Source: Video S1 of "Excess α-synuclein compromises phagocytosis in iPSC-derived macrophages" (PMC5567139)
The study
The authors make macrophages (pMac) from human induced pluripotent stem cells of healthy donors and of Parkinson's disease patients with SNCA mutations, as a model related to microglia. They study how these cells handle α-synuclein, the protein that forms aggregates in Parkinson's disease.

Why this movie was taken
It is part of the tests of how control pMac deal with α-synuclein supplied from outside. Pre-formed α-synuclein fibrils labelled with Oregon Green 488 were added to the culture at 10 µg/ml. Green is the labelled α-synuclein; the grey image is transmitted light and shows the unlabelled cells. Single panel, one field of view. According to the matching figure legend, one image was taken every 5 min for 18 h (219 frames in the file). The exact delay between adding fibrils and the first frame is not stated. No clock or scale bar is visible in the first and last frames.

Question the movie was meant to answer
What happens to the green fibril material over time in a culture of macrophages, and how do the cells behave towards it?

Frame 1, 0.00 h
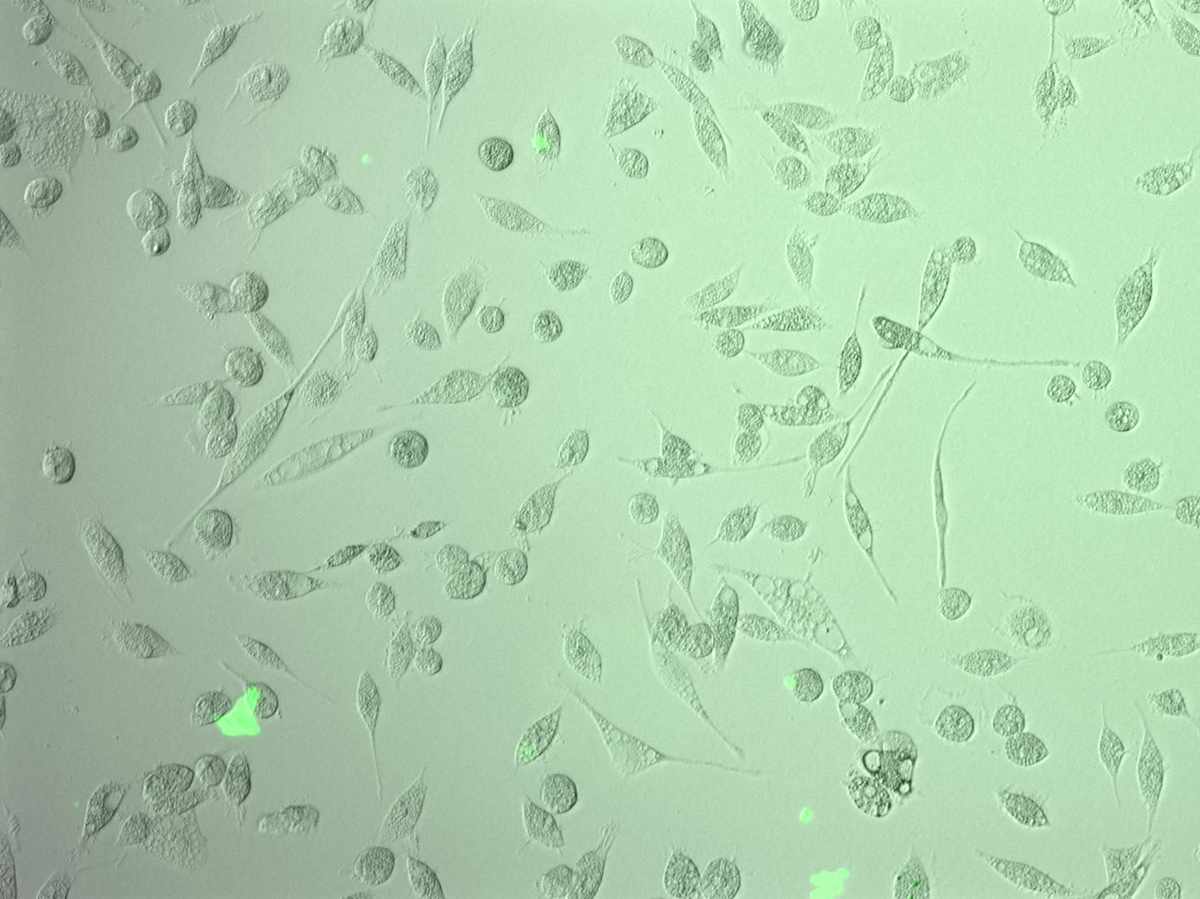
These are human macrophages made from healthy-donor iPSCs, a microglia-like model. Such cells crawl on actin-driven protrusions, probe their surroundings and engulf particles they bind. Large aggregates normally enter by phagocytosis, and smaller fibrils also by endocytosis or macropinocytosis; the resulting compartments mature and fuse with lysosomes, where proteases attack the cargo. The experiment supplies pre-formed α-synuclein fibrils and asks whether the cells find, internalise and perhaps break down this material, which is built from β-sheet and resists digestion.

The culture is healthy-looking but mixed: round cells, some bearing fine surface projections, sit among spindle-shaped cells with long processes, a morphology typical of adherent, polarised macrophages. Many contain vacuoles, and one heavily vacuolated cluster may be stressed or dying. Most of the conspicuous labelled α-synuclein is still in a few clumps, far larger than single fibrils, so the fibrils have probably aggregated. One clump touches two round cells, while others lie apparently free. A few cells already coincide with signal, including one spindle cell with scattered puncta over part of its body. This could be early uptake, surface binding or fibril fragments still floating above the cell, and one projection cannot tell these apart. Most cells show no distinct puncta. Later dimming would not prove degradation, since Oregon Green also bleaches and weakens in strongly acidic lysosomes.

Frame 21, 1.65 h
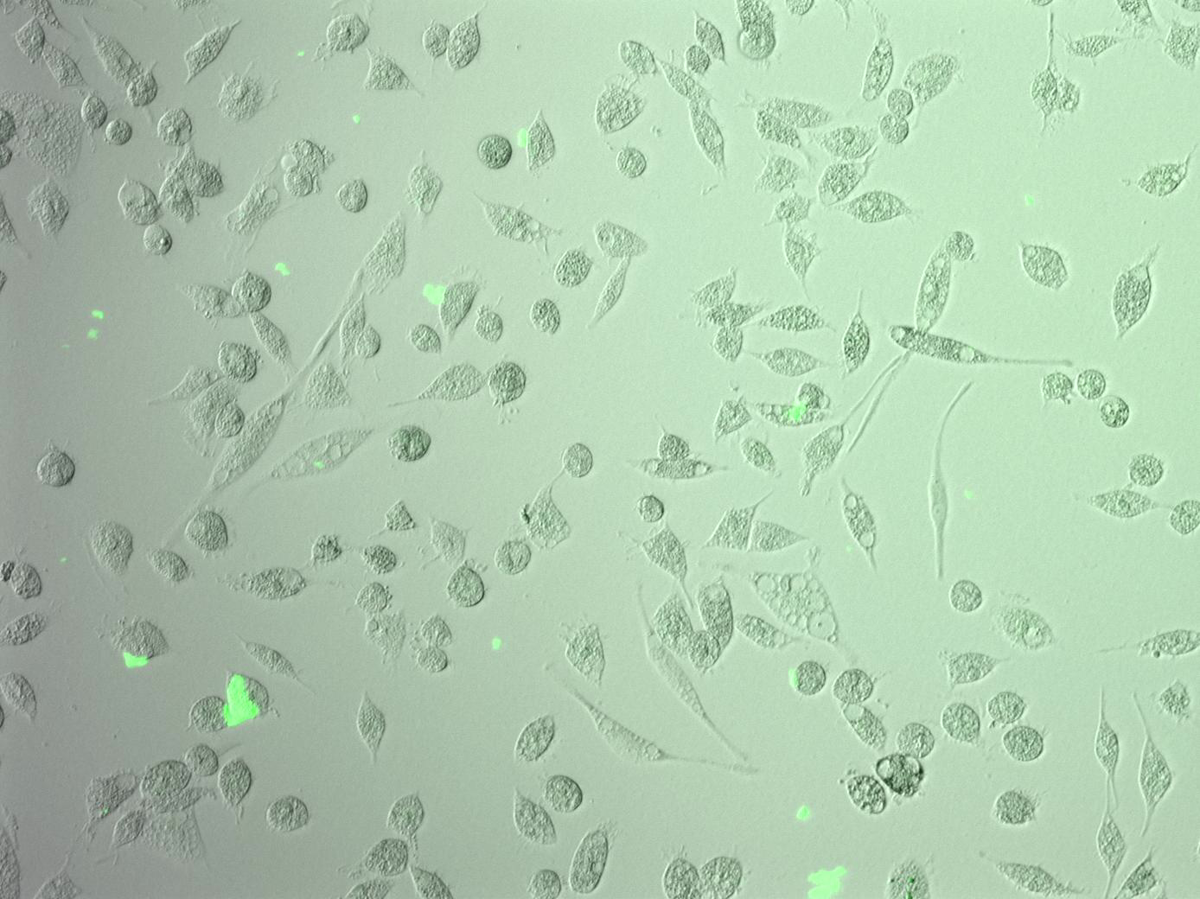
Fibril aggregates are still reaching the macrophages, and the cells are beginning to handle those that land within reach. New clumps of labelled α-synuclein keep appearing among the cells, most of the larger ones within about half an hour and smaller ones later, some blurred before they sharpen, so they are probably sinking out of the medium. More signal here therefore means delivery, not fibril growth.

One arrival lies just off a cell at 0.25 h, then sits compact against its edge by 0.58 h. The largest clump is reshaped and shifts onto one of its two round neighbours over the same period, then barely changes. Probably actin-driven protrusions pull on bound material, but it may be too large to engulf quickly. Clumps without a touching cell mostly stay put, suggesting that handling needs contact.

A vacuolated spindle cell gains small puncta by 1.40 h, at its edge first and then over its body, consistent with uptake or surface binding. The scattered puncta seen over another spindle cell at the start are gone five minutes later, too fast for digestion, so they were probably fragments floating past it rather than cargo inside.

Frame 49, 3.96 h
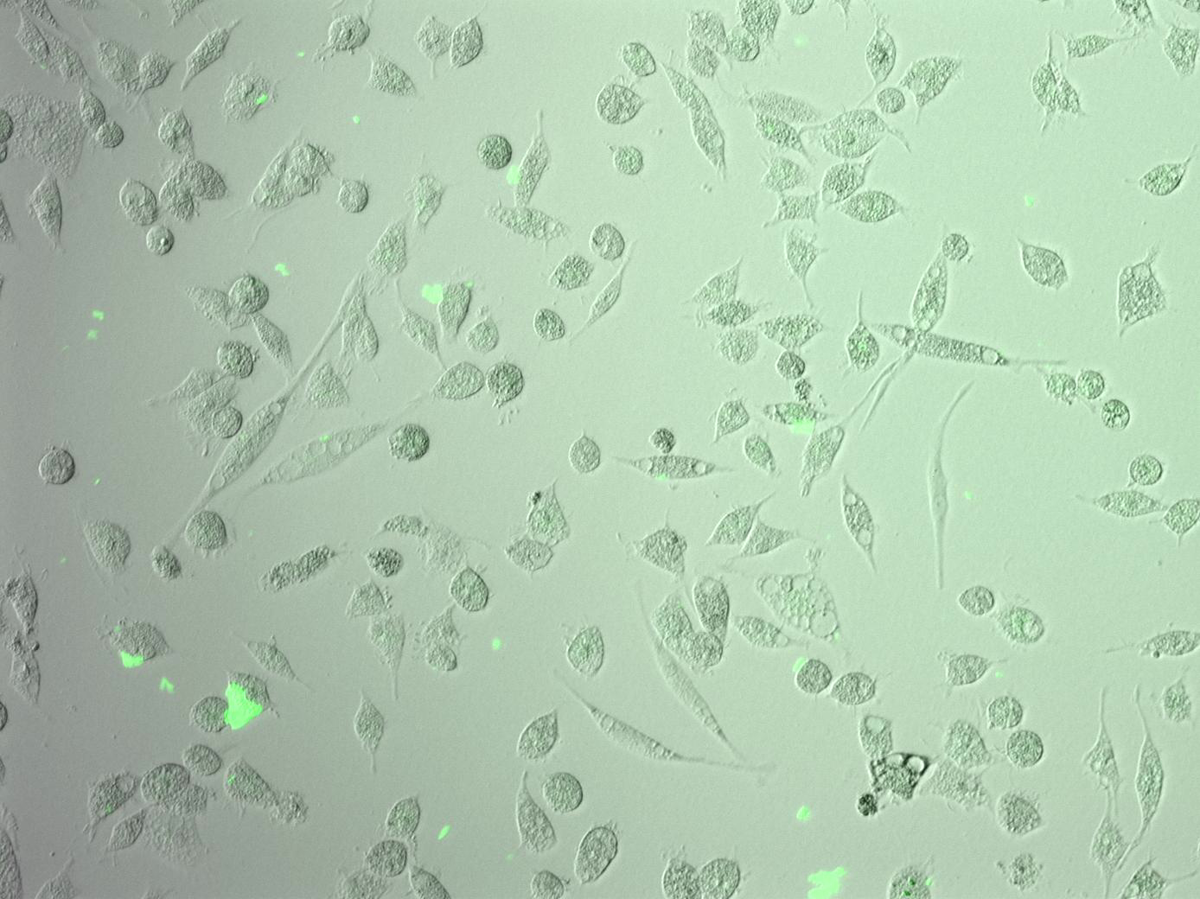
Macrophages now appear to be taking up α-synuclein from the medium, not just from visible clumps. Faint granular signal builds gradually in many cell bodies that touch no clump, and from about 2.8 h several cells hold distinct central puncta. Probably they endocytose small fibrils and gather them in endosomes or lysosomes, though surface binding and autofluorescence remain possible. A few clumps still land, the last sizeable free ones at about 2.2 h. Contact may matter for large aggregates only. The largest clump hardly changes, and the one on a vacuolated spindle cell shifts toward its edge by 2.06 h and stays there, so contact alone does not ensure engulfment.

Some cells are also dying. Two round cells shrink, one breaking into dark beads by 2.06 h, as in apoptosis. A third small round cell blisters against a neighbour at 2.39 h and is almost absorbed into its outline by 3.2 h, probably by efferocytosis. In the vacuolated cluster one cell collapses to a small dark body by 3.96 h, but the vacuolated cell beside it persists. Because unlabelled cells die too, this movie cannot attribute death to fibrils.

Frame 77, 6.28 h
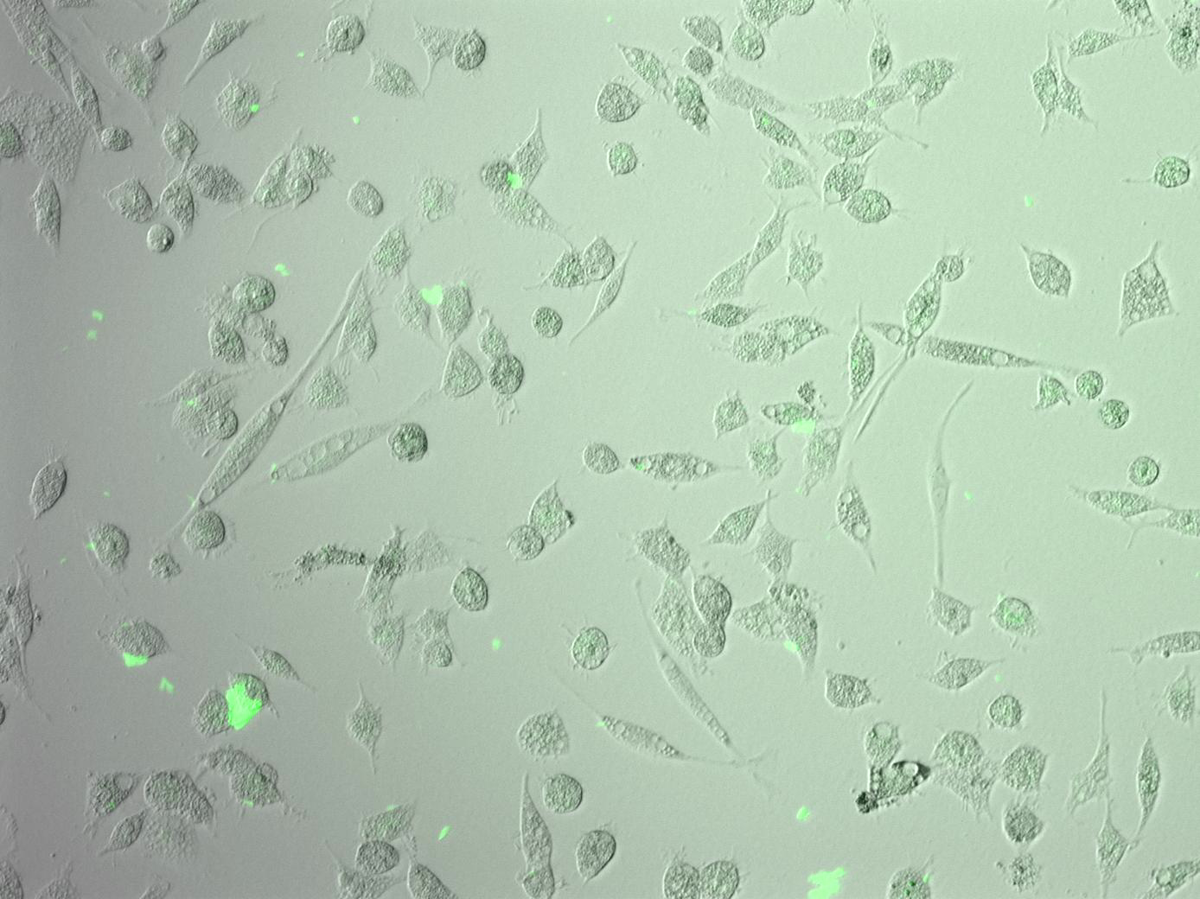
The macrophages are now handling two kinds of cargo, dying cells and α-synuclein, and one cell seems to take both. A vacuolated spindle cell, not the one that gained puncta earlier, carries labelled puncta and has a small dark round cell against it until 4.38 h; by 4.71 h that body is gone and dark granules lie within the spindle cell, probably efferocytosis. Its puncta shift from one edge to mid-cell by 5.12 h, then to one end by 5.86 h, as do those of the earlier cell. This fits endosomes or lysosomes moving along microtubules, although drift along the surface is not excluded. Elsewhere another rounded, darkened cell pales and disappears against its vacuolated neighbour by 5.86 h, probably engulfed too.

Larger aggregates are still worked on by contact. A vacuolated cell spreads up to the clump beside a spindle cell between 5.53 and 5.86 h, and the clump becomes more compact where they meet. A round cell on its other side roughens at 5.69 h and shifts with it, so that cell may be dying and part of the cargo. Chance crawling could bring them together as well as attraction. Another cell-borne clump becomes a compact spot at the cell's edge, through gathering, folding or rotation, while untouched clumps stay put and the largest persists.

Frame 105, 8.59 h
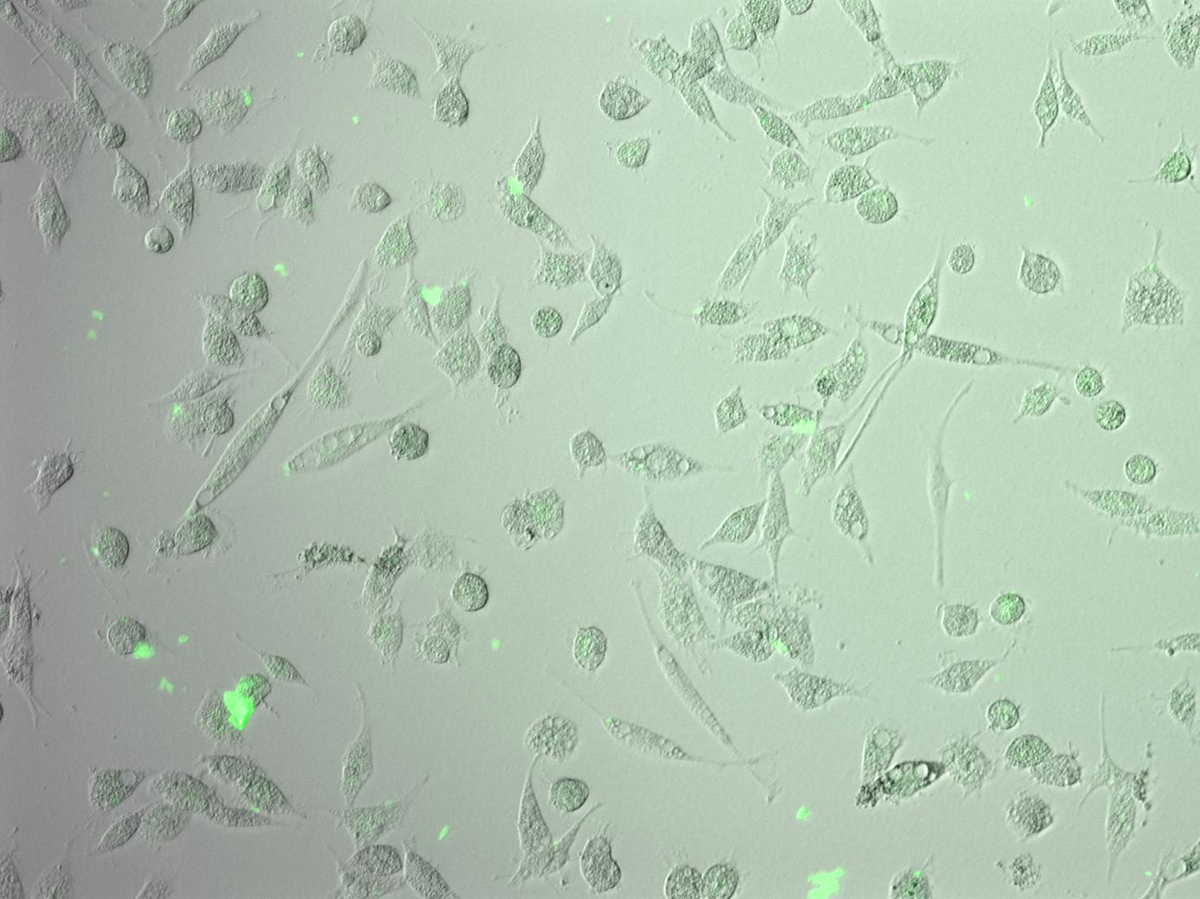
The macrophages are clearing dead neighbours faster than they dispose of large α-synuclein aggregates. The round cell at the clump shared with a spindle cell darkens by 7.02 h, merges with its elongated vacuolated neighbour's outline by 7.43 h and shrinks there to a few dark granules by 8.59 h, probably efferocytosis followed by digestion. The clump remains between the two surviving cells. Elsewhere, dark remains move from a cell's edge to the junction of a doublet, and a spindle cell breaks up, leaving debris against a branched cell.

Aggregates still move only with cells. One holds its place below a macrophage until 8.17 h; by 8.59 h the cell has rounded and the clump has shifted around its edge. A small piece nearby appeared at 7.84 h, before this shift, and then lies still, so it is probably a new arrival rather than a torn fragment. Untouched clumps stay put.

Granular signal in cells is still rising, to nearly twice its level at 3.96 h, which fits continuing uptake of small fibrils, although autofluorescence may contribute. The efferocytosing spindle cell's puncta fade and move inward from its end, consistent with endosome traffic, quenching or focus change, so not proof of degradation.

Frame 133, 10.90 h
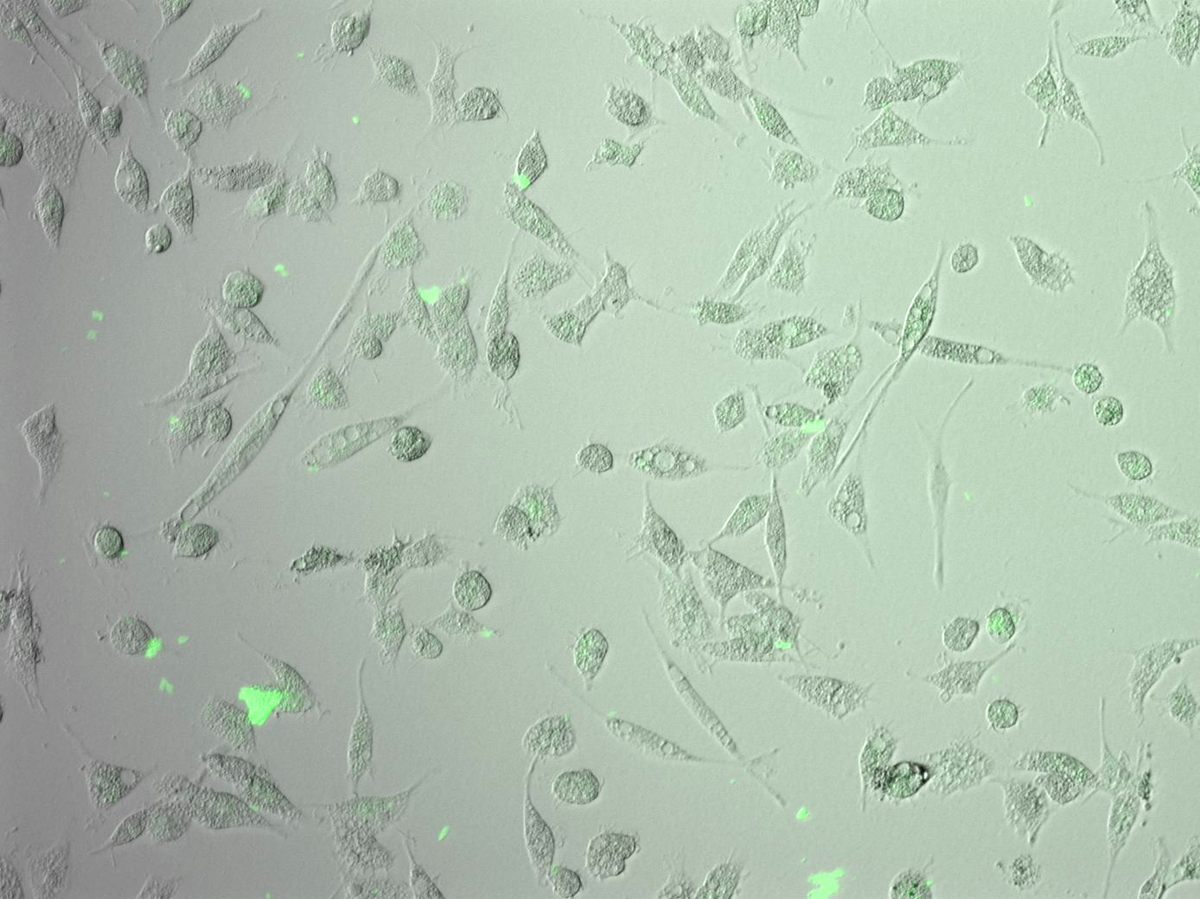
A macrophage now seems to capture a free α-synuclein aggregate by extending toward it, the clearest contact-dependent handling so far. One cell of a round pair flattens and separates from its neighbour by about 10.16 h, and its tip reaches the small, previously stationary clump by 10.49 h. By 10.90 h the clump has shifted slightly toward the cell and is still at its edge. Actin-driven protrusion, adhesion and traction would explain this. The approach may be chance exploration rather than attraction, and engulfment is not shown.

The largest aggregate also yields. A spindle cell meets the round cell at its upper side by 9.00 h; the round cell then stretches out beneath the spindle cell, its signal-bearing body still visible beside the clump. Between 10.49 and 10.90 h the clump broadens and shifts toward the two cells. Pulling is likely, but its size probably still blocks uptake.

Granular signal in the cells has stopped rising since about 8 h, so uptake may have slowed, or loss by bleaching, quenching or breakdown may now balance it. Clearance of dying cells is not uniformly quick: dark remains persist in the doublet, and the broken spindle cell's debris still lies against the branched cell.

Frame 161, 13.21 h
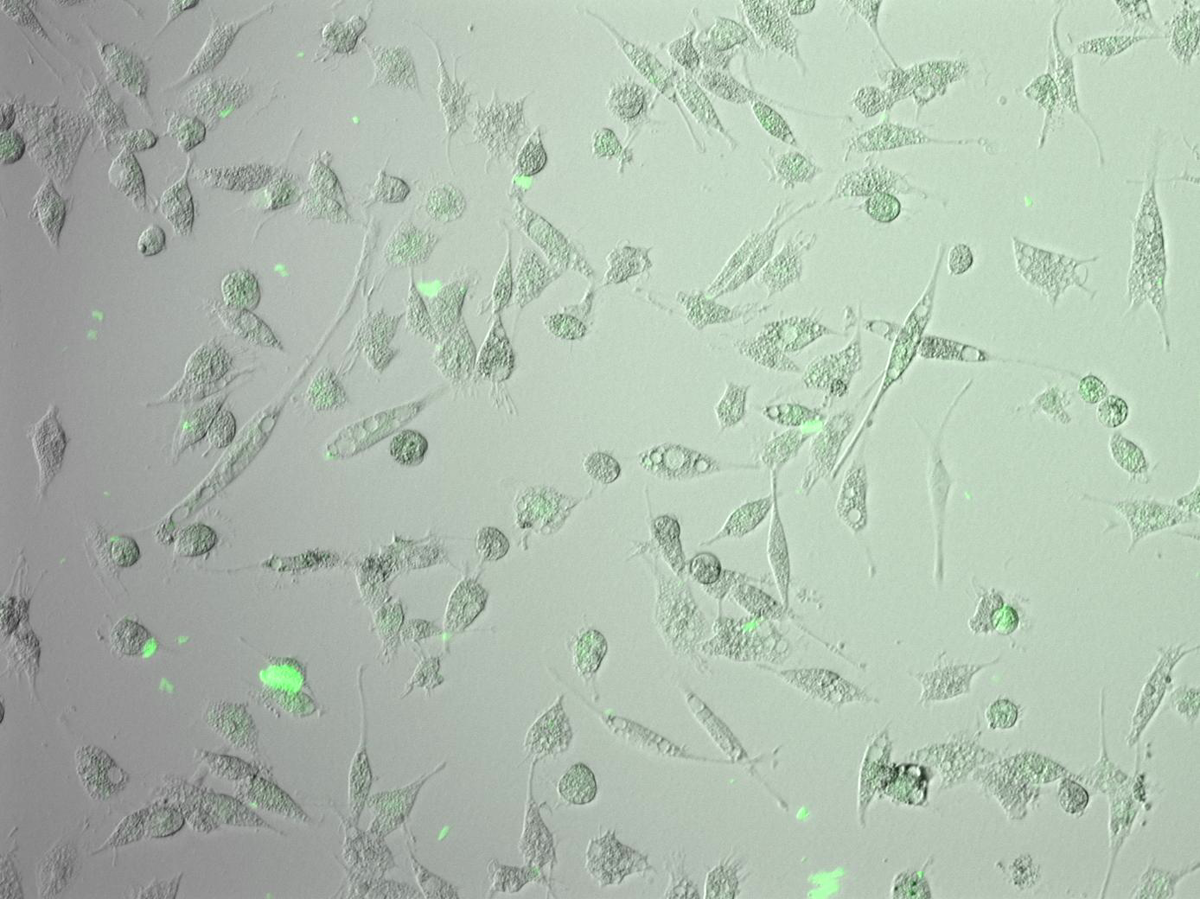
Two macrophages now draw the largest α-synuclein aggregate away from a third, weakening my view that size alone stops cells from handling it. From 11.64 h the clump loses contact with its other neighbour, shifts toward the spindle cell and its stretched, signal-bearing partner and becomes more compact; by 13.21 h it lies between these two bodies, one on each side. Adhesion and actin-driven contraction would explain this, but the clump could be lying on the cells rather than inside either.

The free clump reached earlier is also carried back, moving stepwise with the cell that touched it. At about 12.9 h a larger round neighbour elongates and puts its tip on the same clump, so two cells now contact it. This supports capture by adhesion and traction, though internalisation remains unproven. Clumps without contact still stay put, yet several have dimmed by roughly a fifth to a half, so bleaching or weaker excitation lowers signal without any cell. Bright material persists, and there is no sign of bulk degradation.

The doublet separates between 12.06 and 12.47 h. Its dark remains stay with the granular, signal-bearing partner, suggesting that this cell holds the debris.

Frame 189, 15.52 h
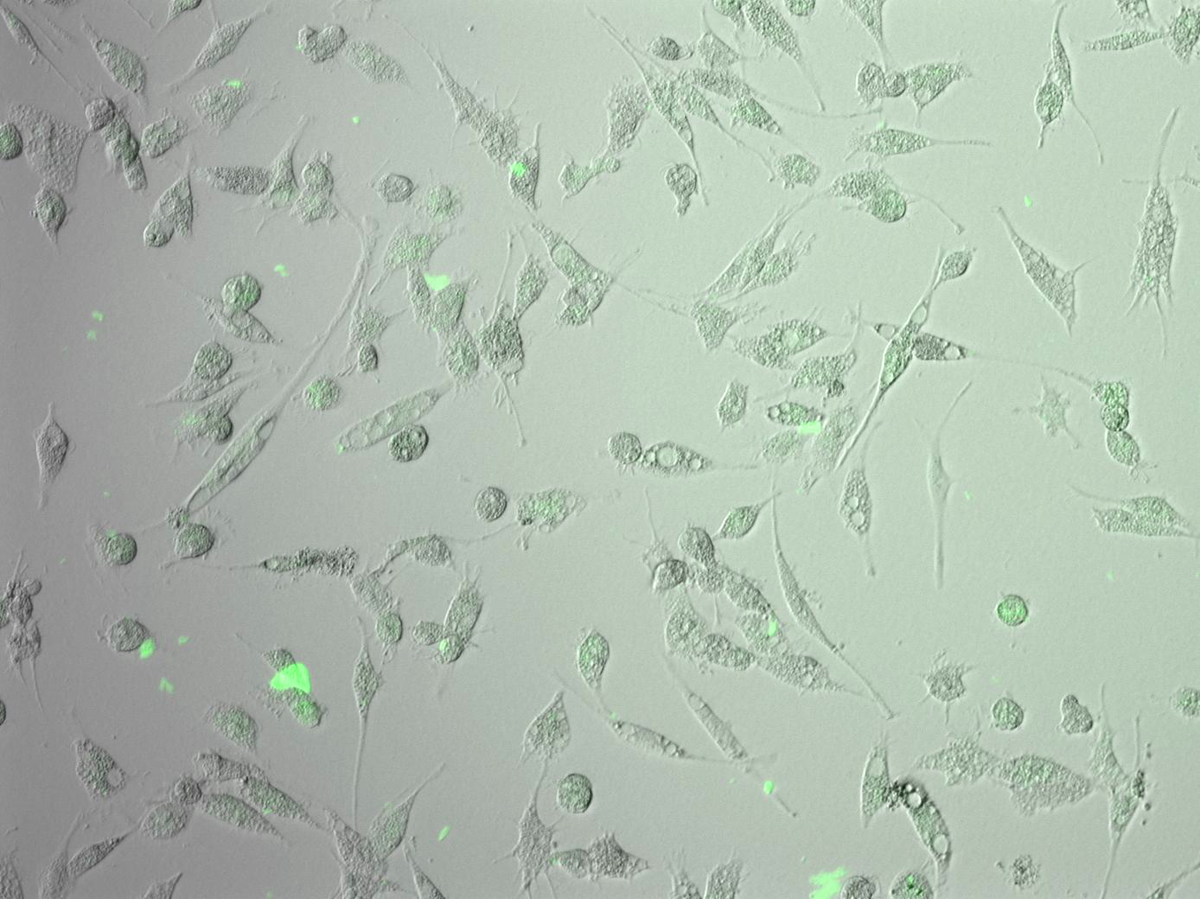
The macrophages are now pulling labelled α-synuclein clumps from their edges onto their bodies, a movement that could lead to uptake. One clump rides at the edge of a moving cell until 14.78 h; by 15.11 h it overlies the body and stays there at 15.52 h as the cell elongates. Phagocytic cup closure followed by inward transport would explain this, but so would rearward actin flow carrying it over the upper surface.

A spindle cell also retrieves a clump: it lies still just off the tip of a process until 14.53 h, moves within the next five minutes and is well along the process by 14.78 h. The abrupt start fits adhesion and then traction.

Another encounter begins at the lower edge. A round macrophage crawls quickly to the large free aggregate there, which has not moved since the start, and lies against it at 15.52 h.

The largest aggregate becomes wedge-shaped but remains partly exposed between its two cells. The small clump held by two cells stays at their junction, and a third, small round cell overlaps it at 15.52 h. A vacuolated cell stretches out from the dark material near the lower edge, so at least one cell there is alive.

